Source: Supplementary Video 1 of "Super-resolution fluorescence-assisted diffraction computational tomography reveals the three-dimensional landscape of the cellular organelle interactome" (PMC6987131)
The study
The authors build a microscope that combines label-free three-dimensional optical diffraction tomography (ODT), which maps refractive index, with two-dimensional super-resolution fluorescence imaging (Hessian SIM), and use it on living cultured cells.

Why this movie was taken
It is a long ODT-only recording of a dividing COS-7 cell, with no fluorescent label or drug treatment mentioned. Grey level is refractive index difference (Δn, bar from -0.013 to 0.027): brighter means higher index, darker means lower. No marker identifies individual structures. Three panels show planes of the same volume: Z0, Z0+0.86 µm and Z0+1.72 µm. The printed clock appears to be h:min:s, from 00:00:00 in the first frame to 01:22:50 in the last. Volumes are probably about 10 s apart (inferred from a supplementary table). Scale bar 5 µm at the start; the last frame is an enlarged view with a 1 µm bar. Whether the clock restarts or repeats when the view changes is not known.

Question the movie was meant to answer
Which structures inside a dividing cell can be seen without labels, and how do their shape, position and movement change over time?

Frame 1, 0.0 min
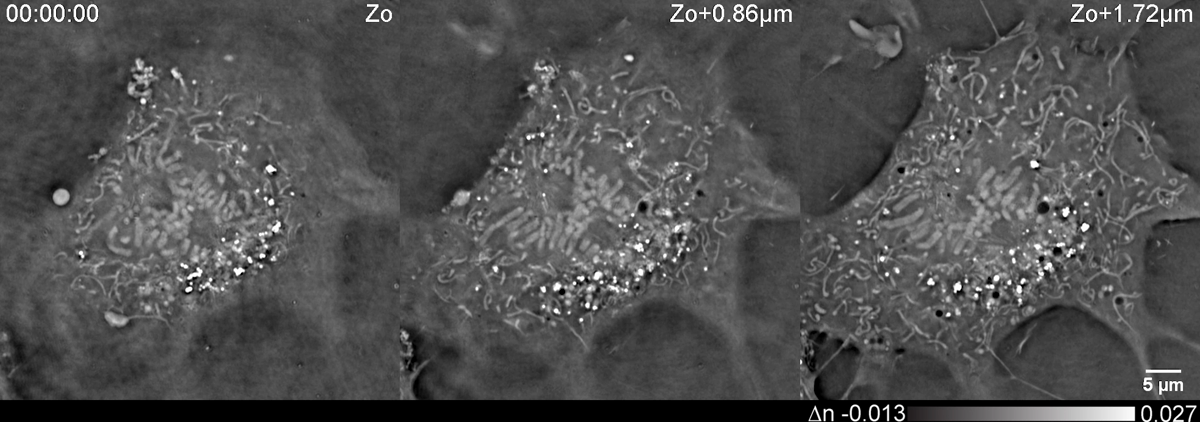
This COS-7 cell, a flat monkey kidney fibroblast-like cell, is already in mitosis. Its chromatin has condensed into separate stubby rods, visible without a label because packed DNA and protein raise the refractive index slightly above that of the surrounding cytoplasm. No nuclear boundary or nucleoli can be made out, and the rods are not yet in one compact plate, so prometaphase is the likeliest stage. Many rods lie side by side in a curved, branching band bordering clearer areas. Spindle microtubules probably occupy those areas, but they are not resolved; the branching could mean incomplete alignment or a multipolar spindle, which is plausible in an aneuploid line like this.

Around the chromosomes, thread-like and looped mitochondria fill the cytoplasm but are largely kept out of the chromosome region. The very bright granules crowded along one side are probably lipid droplets, perhaps with dense lysosomes, while the dark round bodies are probably fluid-filled vacuoles of low index. The cell remains spread, with little mitotic rounding.

In a normal division, spindle fibres capture kinetochores, align the chromosomes and then separate sister chromatids before cytokinesis. The recording tests whether refractive index alone can follow this, along with how the organelles are distributed.

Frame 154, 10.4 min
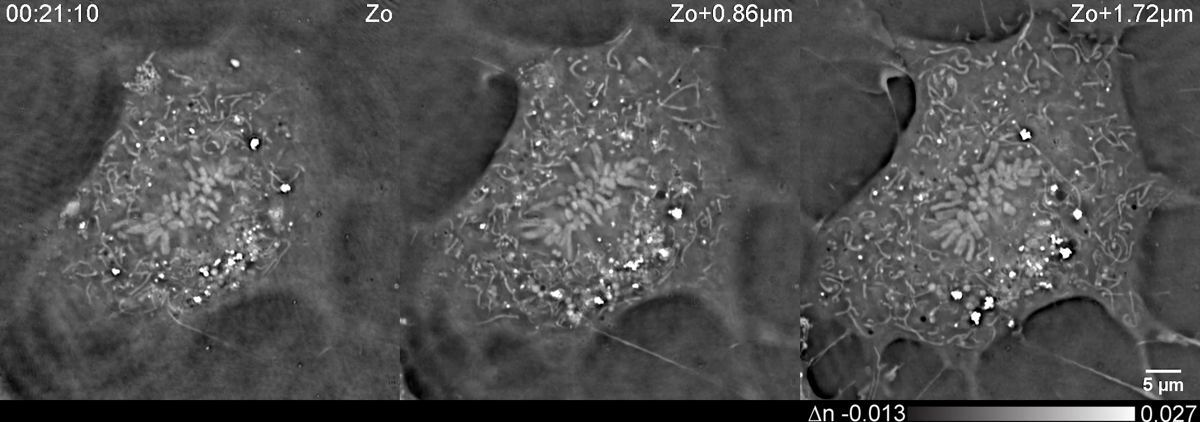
Over about 21 minutes on the movie's clock, the spindle gathers the chromosomes into one plate, carrying the cell from prometaphase to metaphase or very close to it. The branched, curved band loses its side arm within the first several minutes, then straightens into a single oblique row by about 18 minutes. This gradual congression fits kinetochores being captured from both sides and balanced by opposing microtubule pulls, with motors pushing on the arms. Chromosomes at the row's ends still fan outward, probably because their arms trail away from the spindle. Clear zones now flank both faces of the plate, presumably the two half-spindles, so the multipolar option raised earlier looks less likely. No sister chromatids have separated.

Mitochondria remain threads excluded from these zones. The dense granules, first crowded on one side, now form fewer, larger clumps there, with more small ones across the plate; clustering or fusion cannot be distinguished. The cell margin pulls in slightly, opening gaps beside neighbours, possibly weak mitotic retraction.

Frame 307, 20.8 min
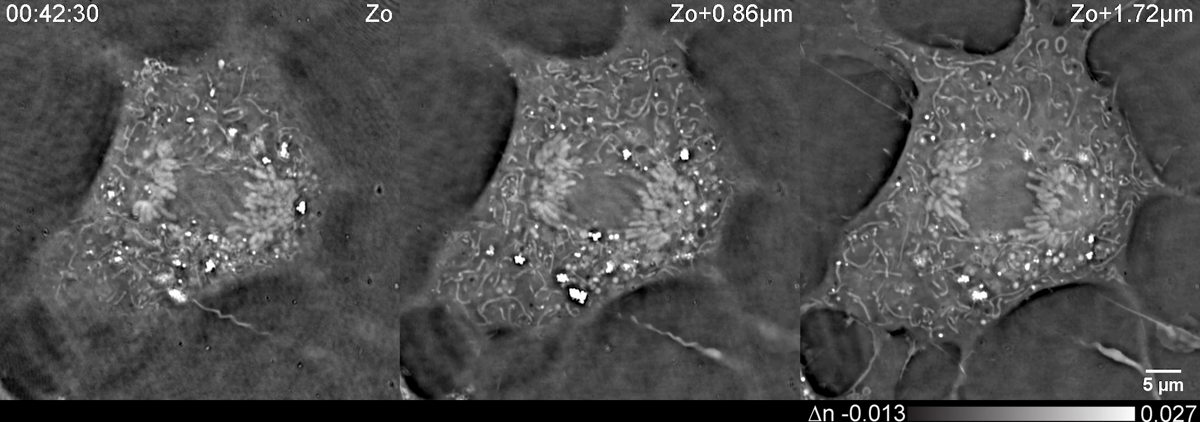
The cell has passed from metaphase into anaphase, and its sister chromatids now form two sets heading for opposite poles. The plate holds until about 34:30 on the clock. By about 35 min it has broken up into a broad field of finer rods, and by 38:40 two sets stand roughly 13 µm apart. The gap then widens more slowly, to about 15 µm at 42:30. This abrupt, near-synchronous split fits separase cutting cohesin once the spindle checkpoint is satisfied, a trigger known from other work. Two sets confirm a bipolar division.

Many rods trail toward the middle, as expected when kinetochores lead and arms drag, and each set packs tighter as it travels. Shortening kinetochore fibres and spindle elongation probably both contribute. Faint streaks in the interzone may be midzone microtubule bundles, but nothing identifies them.

Mitochondria and granules stay mostly outside the interzone, with some now bordering it. No cleavage furrow is evident. A thin fibre beyond the cell edge turns wavy, perhaps a retraction fibre losing tension.

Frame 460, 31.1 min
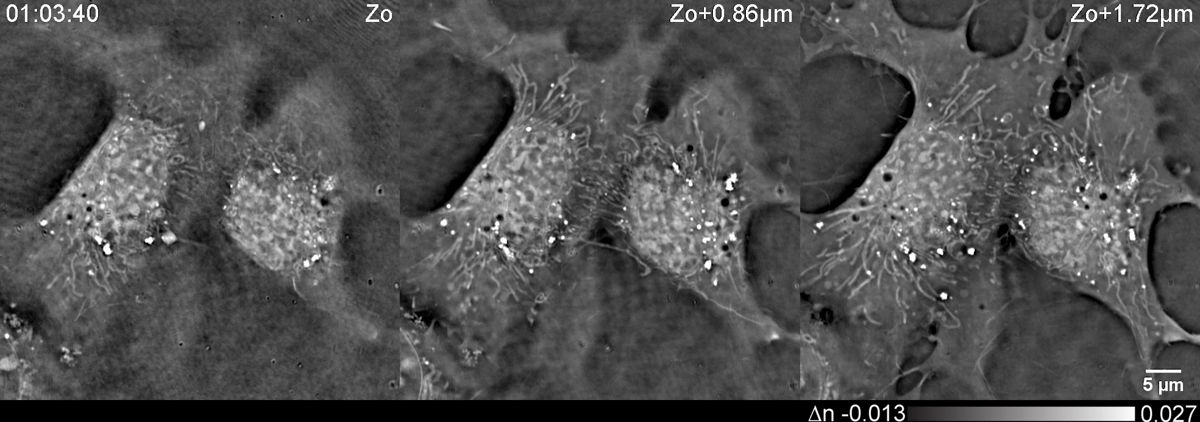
The cell has moved from late anaphase through telophase, and its two chromosome sets are becoming daughter nuclei. The sets reach about 16 µm apart at 44-46 min on the clock and then part no further, so poleward travel is over. By 46:10-49:30 the rods have merged into compact, lobed bands, consistent with chromosomes clustering before a shared envelope encloses them. From about 50 min both sets swell into broad mottled masses. A smooth edge lines the interzone side of one nucleus by 53-54 min, and the other has a sharp, smooth rim by about 1:00. Decondensation and nuclear import through new envelopes, driven by mitotic phosphorylation being reversed, probably explain this, although no envelope protein is marked. The mottling may be residual condensed chromatin or re-forming nucleoli.

From about 52:50 mitochondria change from curled threads to straighter ones that radiate from each nucleus, suggesting that interphase-like microtubule arrays are rebuilding. Others enter the formerly clear interzone.

The margin between the daughters arches inward, mainly on one side, and the notch deepens from about 56:40, probably a cleavage furrow driven by an actomyosin ring. At its tip a dense body with a tapering tail condenses between about 55:30 and 57:20, a probable early midbody. A low-index gap opens beside it by about 1:01:30. Cytoplasm still joins the daughters, so cytokinesis is incomplete. The outer margins extend, suggesting respreading.

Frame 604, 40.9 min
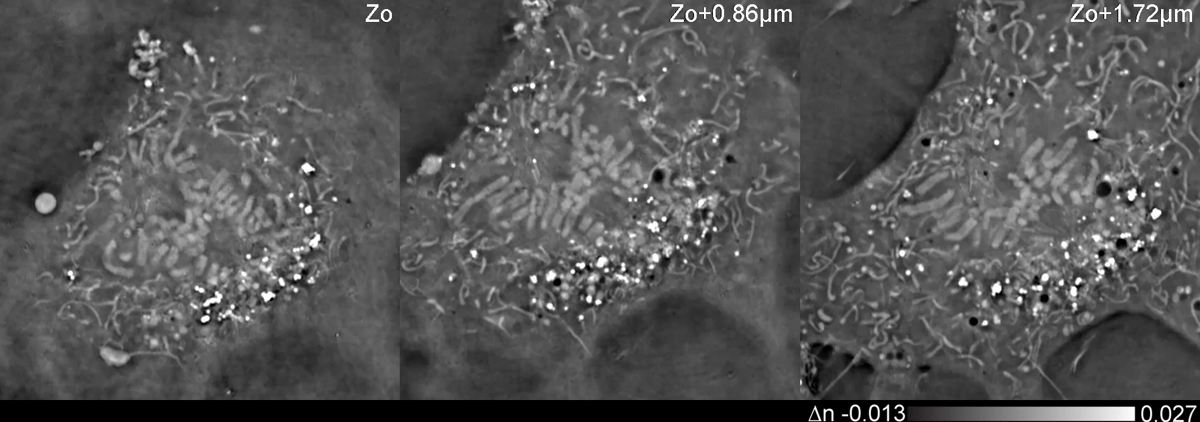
The daughters complete most of cytokinesis and their nuclei move toward interphase. Between about 01:03:40 and 01:10:20 on the clock, the gap between them lengthens and the remaining link thins around the dense body already present at the furrow tip, which becomes spindle-shaped on a fine thread. This is probably the midbody, where packed midzone microtubules and proteins would raise refractive index. It persists to the end of this pass at 01:22:50, so abscission is not seen.

In both nuclei, the fine mottling gives way to fewer, larger, rounder dense bodies on a more even background, clearest from about 01:13:40. Chromatin decondensation and nucleoli assembling by fusion of smaller precursors probably explain this; residual condensed chromatin remains possible.

Small, low-index vacuoles, sparse at anaphase, accumulate beside both nuclei: detectable ones in the plane at Z0+1.72 µm roughly double, from about 20 at 1:02 to more than 40 at 1:22. Endocytic uptake may be resuming as the cells leave mitosis, but nothing here marks their origin. One daughter spreads a growing lobe, into which mitochondria extend, consistent with restored adhesion and microtubule tracks.

The rod-like chromosomes at 40.9 min are not a new mitosis: with no clock and the same arrangement as at the start, this looks like an enlarged replay of the parent's prometaphase.

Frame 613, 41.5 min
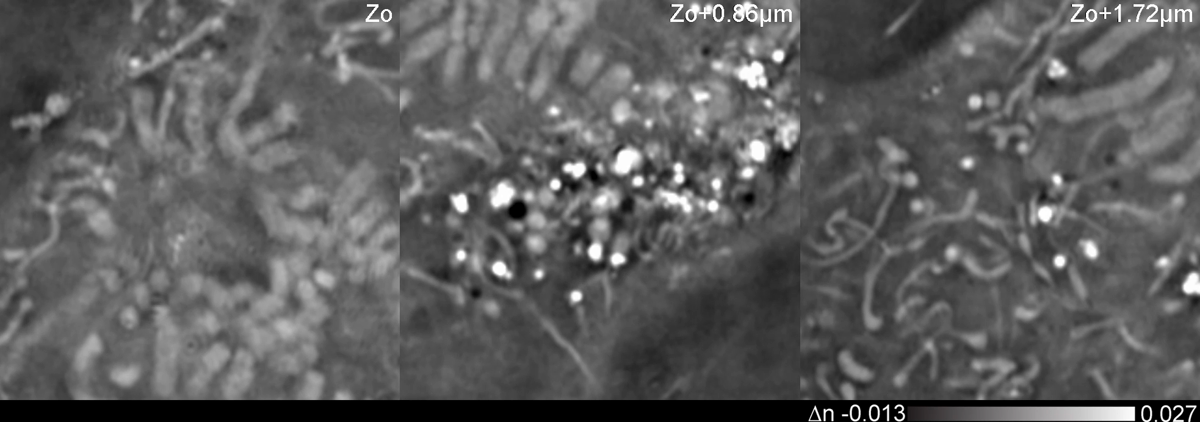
The parent cell does not visibly progress here. Chromosomes, granules and mitochondria keep their arrangement while the view enlarges about threefold, which supports reading this as a held or replayed prometaphase rather than a second division. The three enlarged planes also show different parts of the cell: the chromosomes, the granule-rich flank and an outlying stretch of cytoplasm. 'Lowest' and 'upper' follow only the plane labels; cell margins are sharpest at Z0+1.72 µm, so that plane may lie nearest the coverslip.

In the lowest plane, chromosome rods curve around a clear zone, many pointing toward it. Faint streaks and a few small, dense specks lie within that zone, which is probably a spindle pole region with microtubules reaching toward kinetochores, but no marker confirms a centrosome or fibres.

In the middle plane, the granule crowd is mixed. The very bright, round bodies are probably lipid droplets and the dimmer grey spheres lysosomes: in separate recordings of the same study, a lipid dye and a lysosome dye label bodies of just these two appearances. The dark body, of low index, is probably a watery vacuole.

In the upper plane, mitochondria are clearly thinner than the chromosomes. Many remain curved or looped tubules, so mitotic fission, common in other mammalian cells, has not broken the whole network into short pieces.

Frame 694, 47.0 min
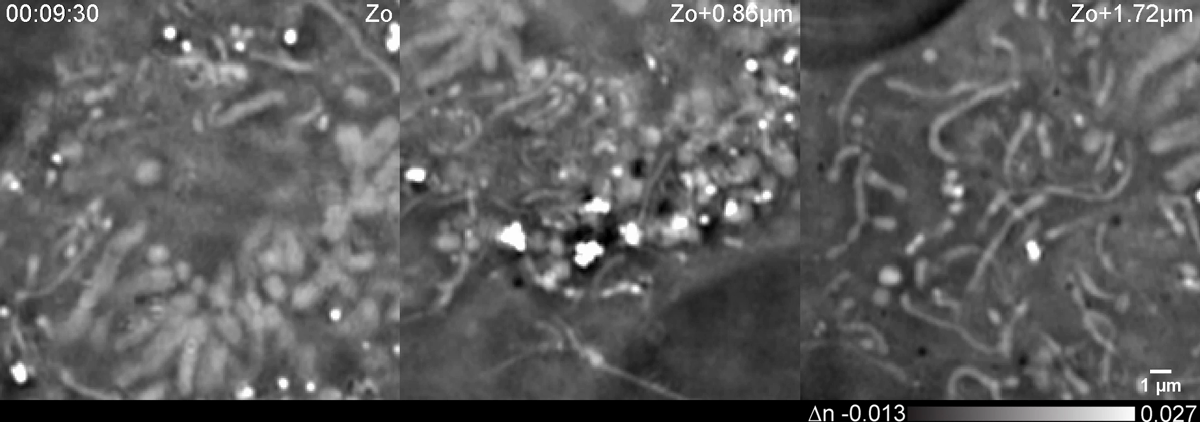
The clock restarts at 00:00:20, confirming that this is the parent cell's prometaphase replayed at higher magnification. In the lowest plane, chromosomes first curve around the spindle zone. The rods along its upper edge thin out by about 05:40, and mitochondria and granules occupy that edge by 09:30. This matches the lost side arm of the band: the spindle is probably drawing those chromosomes toward the forming plate, though some may simply leave this plane. The remaining rods fan toward the cleared zone, where faint streaks around 02:00 fit spindle fibres.

In the middle plane, many scattered dense granules become fewer clumps by 05:40-09:30. The clumps stay lobed, so clustering of probable lipid droplets now seems likelier than complete fusion, perhaps through microtubule motor transport or crowding by the spindle. Dimmer spheres do not visibly join them, suggesting that they are a different organelle class.

Mitochondria in the upper plane bend and move between frames but stay tubular, some several micrometres long, so wholesale fragmentation still does not occur.

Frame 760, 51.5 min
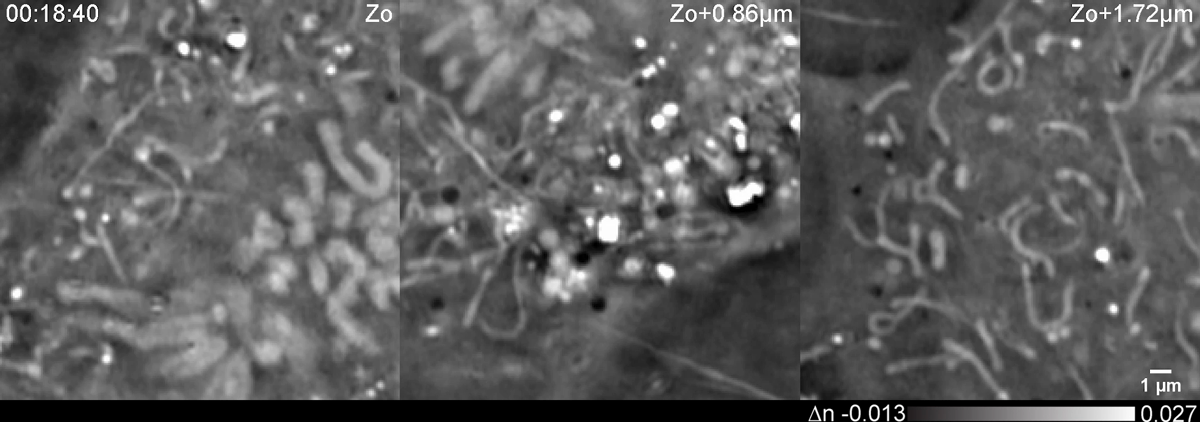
The parent cell continues congressing its chromosomes into the metaphase plate. In the lowest plane, the broad fan of rods loosens into separately visible chromosomes, some hooked or U-shaped by 18:40, as expected if microtubules hold the centromere while the flexible arms trail. The rods at the other end turn more nearly parallel. In the upper plane, chromosomes bordering the field largely fade by 18:40, so they have probably moved toward the plate or changed depth.

Mitochondria progressively occupy the zone that was clear at 09:30, and long threads cross it by 18:40. The spindle that probably excluded them has therefore likely shifted or turned as the plate straightened.

Dense granules regroup repeatedly: some clumps persist to about 17:00, then more single bodies appear. This favours reversible clustering of probable lipid droplets over fusion, although focus also contributes.

Upper-plane mitochondria now include more short pieces, hooks and a ring. Some fission is possible, but tubules leaving the plane would look similar, and long ones persist in the other planes.

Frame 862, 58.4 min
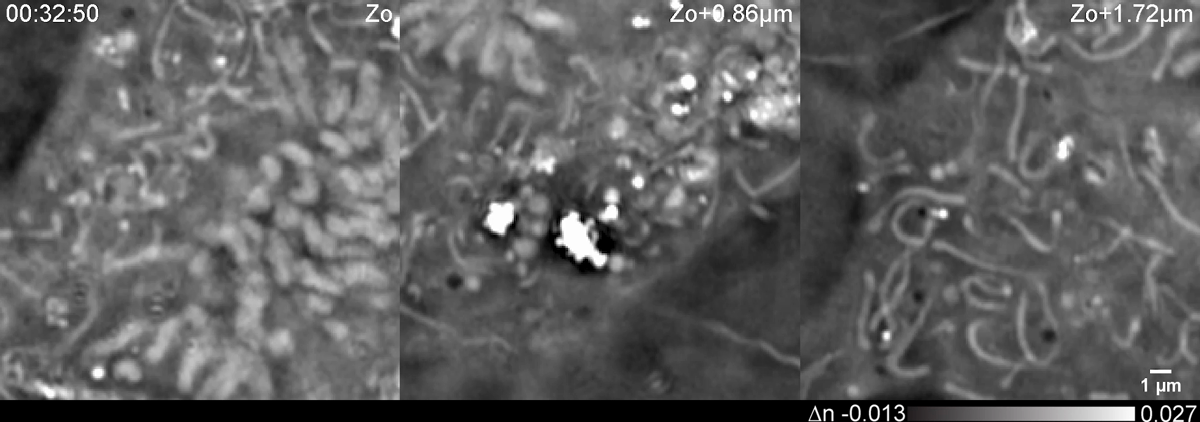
The cell completes its plate and holds it at metaphase through 32:50. In the lowest plane the chromosomes align side by side, forming an orderly oblique row through about 28:10. The row then broadens, and by 32:50 more rods, many bent, are spread across a wider band. They are still as thick as before and no second set has formed, so the sisters remain paired; chromosome oscillation about the spindle equator, or a plate turning within this plane, could widen the row. The wait fits a spindle checkpoint not yet satisfied, though nothing here reports it.

In the middle plane, dense granules line up in a chain at 25:40 and gather by 28:10 into a clump about 2 µm across that lasts through 32:50, with a smaller clump beside it. Its lobed outline still argues for packed, probable lipid droplets rather than complete fusion, but this clustering is more lasting than the reversible regrouping I described earlier. Dimmer spheres remain separate nearby.

Upper-plane mitochondria are again mostly long, curved or hairpin tubules by 28:10-32:50. That weakens the hint of fission, since the short pieces may have been tubules crossing the plane, although re-fusion is possible.

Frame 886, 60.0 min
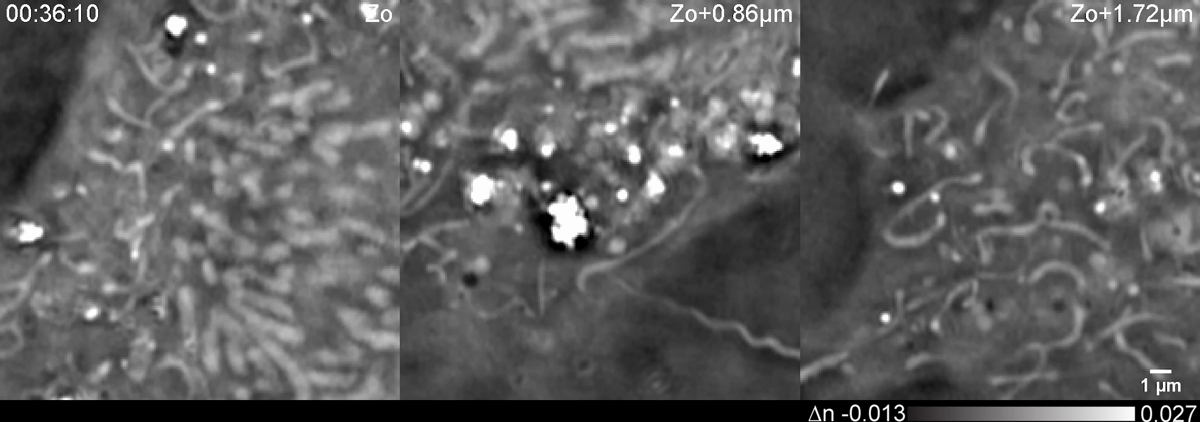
The cell commits to anaphase in this interval: sister chromatids come apart and begin to slide poleward. In the lowest plane, the chromosomes are still thick, bent rods at 33:10. By 34:30 they break up into many smaller, finer units, and by 34:50-36:10 these become slender, nearly parallel rods spread over a wider zone. The thinning and straightening fit single chromatids pulled by their kinetochores with arms drawn out behind, after near-synchronous cohesin cleavage. The visible split therefore falls near 34:30-34:50, within well under a minute across the plate.

In the middle plane, small dense granules beside the large clump join it by 34:30, but it stays lobed, again favouring docking of probable lipid droplets over fusion. Another small clump appears above it, then gives way to separate granules by 36:10, so some contacts are reversible.

A long thread, probably a mitochondrion, lies along the cell margin by 35:40. Upper-plane mitochondria look shorter at the end, but tubules crossing the plane could explain that. The fibre outside the cell becomes wavier, consistent with slackening tension.

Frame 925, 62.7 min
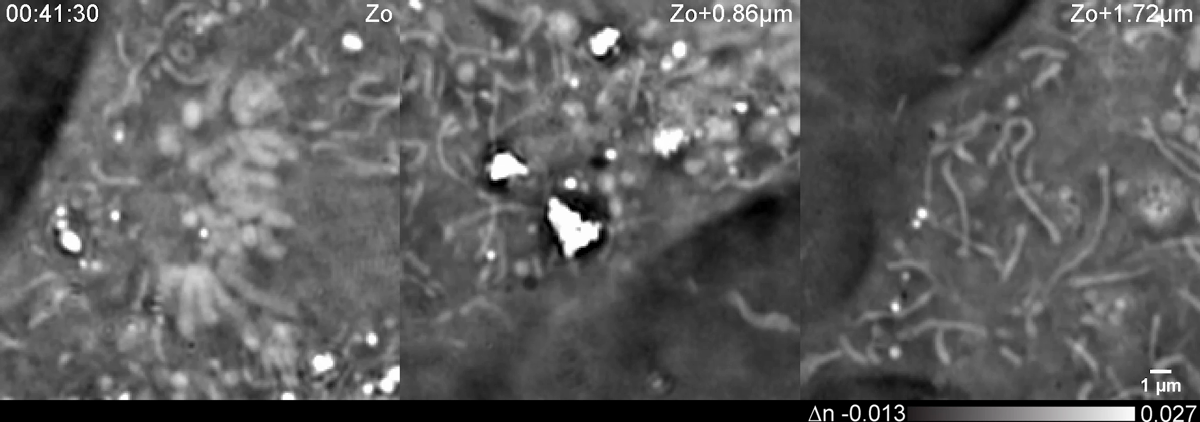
The cell pulls its sister chromatids fully apart, and the set in this view packs tightly near its pole. In the lowest plane, chromatids still fill a broad field at 36:10. By 37:50-38:40 they form a fan whose arms trail into a clearing interzone, and by 39:50-41:30 they shorten and crowd into a lobed band about 5 µm wide. Kinetochore fibres probably reel in the centromeres first, with the arms following; by 41:30 neighbouring chromatids are hard to tell apart, an early step toward merging into one mass. Mitochondrial threads now reach one end of the interzone.

In the middle plane, loose granules gather into a further compact clump by 38:40-39:50, beside the large one and its smaller neighbour, while the largest clump changes from rounded to elongated and then wedge-shaped. This suggests that probable lipid droplets rearrange within a persistent cluster, perhaps under cytoskeletal pulling.

Upper-plane mitochondria are a mixture of short and long pieces at 37:20, with long, straighter tubules more obvious by 41:30. They do not yet radiate from any centre, so this is probably tubules turning into the plane rather than an ordered microtubule array.

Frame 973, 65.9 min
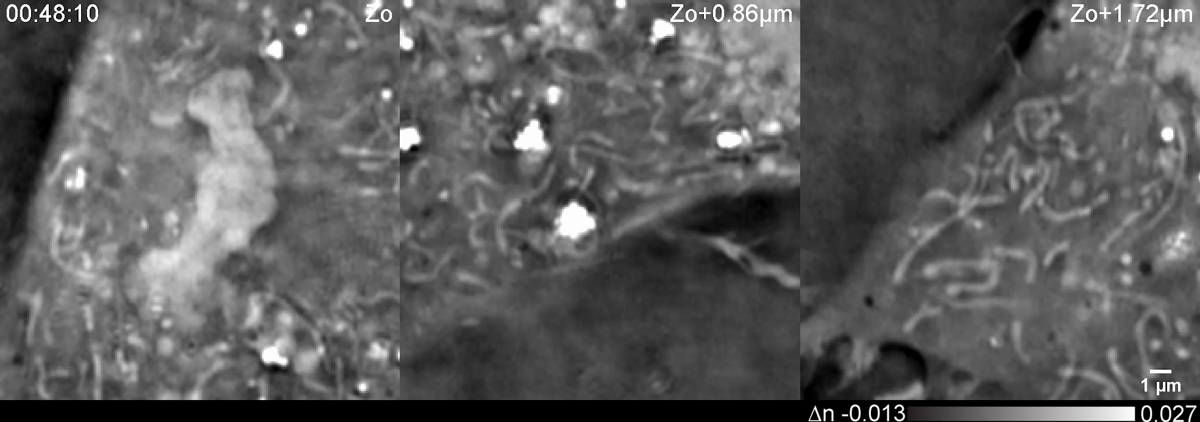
The cell passes from late anaphase toward telophase as the chromatids in this set merge into one mass. At 41:30 finger-like arms still trail into the interzone; they shorten through 44:50, and by 46:10-48:10 the set is a smooth-sided, lobed band, narrowed from about 5 to 4 µm. Its refractive index meanwhile rises to the highest of the division, near Δn 0.016 at about 48 min, as expected if the chromatin is most compact now. The band's hollow faces the pole, as expected if kinetochores converge on a spindle pole. In other cells, Ki-67 helps chromosomes cluster at mitotic exit (PMC8786303), and BAF cross-links their surface so that one envelope encloses them (PMC7289584); neither is marked here. No envelope rim is visible.

Streaks running away from the band's interzone side could be midzone microtubules, though mitochondria lie nearby. In the middle plane, the crowd of dimmer spheres thins and thread-like mitochondria occupy its place, while the largest granule clump goes from wedge-shaped to elongated to rounded but scalloped, again suggesting rearrangement without full fusion.

Upper-plane mitochondria are mixed at 46:10-48:10: some coil together while others lie straight, in no radial order. Gaps beside the cell margin widen slightly, perhaps from cortical contraction.

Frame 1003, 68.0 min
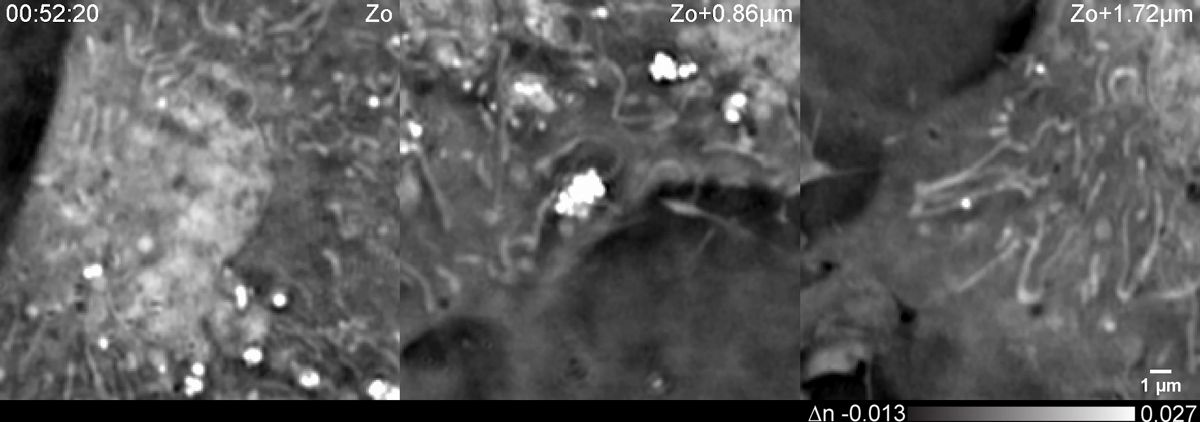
The chromatid set begins turning into a nucleus: its compact chromatin loosens and takes up volume. In the lowest plane the band stays dense and sharply lobed through 49:30, dims from about 50 min, and turns mottled by 51:10-51:30. By 52:20 its core has lost roughly 15% of its peak index difference (Δn from about 0.016 to 0.0135), and it has broadened unevenly beyond its former 4-4.5 µm into the hollow facing the pole. Its outer limit there is hard to place, because mitochondria and bright cytoplasm adjoin it. Broadening with falling index fits decondensation plus water and protein entering through a newly sealed envelope; cell flattening or a depth shift could add to it. The interzone-facing edge is smooth, but no separate rim line stands out yet.

Upper-plane mitochondria uncurl over the same period, forming roughly parallel threads by 51:10 and long hairpins by 52:20, probably along rebuilding microtubules. In the middle plane the largest granule clump elongates, then shows separate beads, which again argues against full fusion. The cell margin beside it arches inward by 52:20, possibly early furrowing or local retraction.

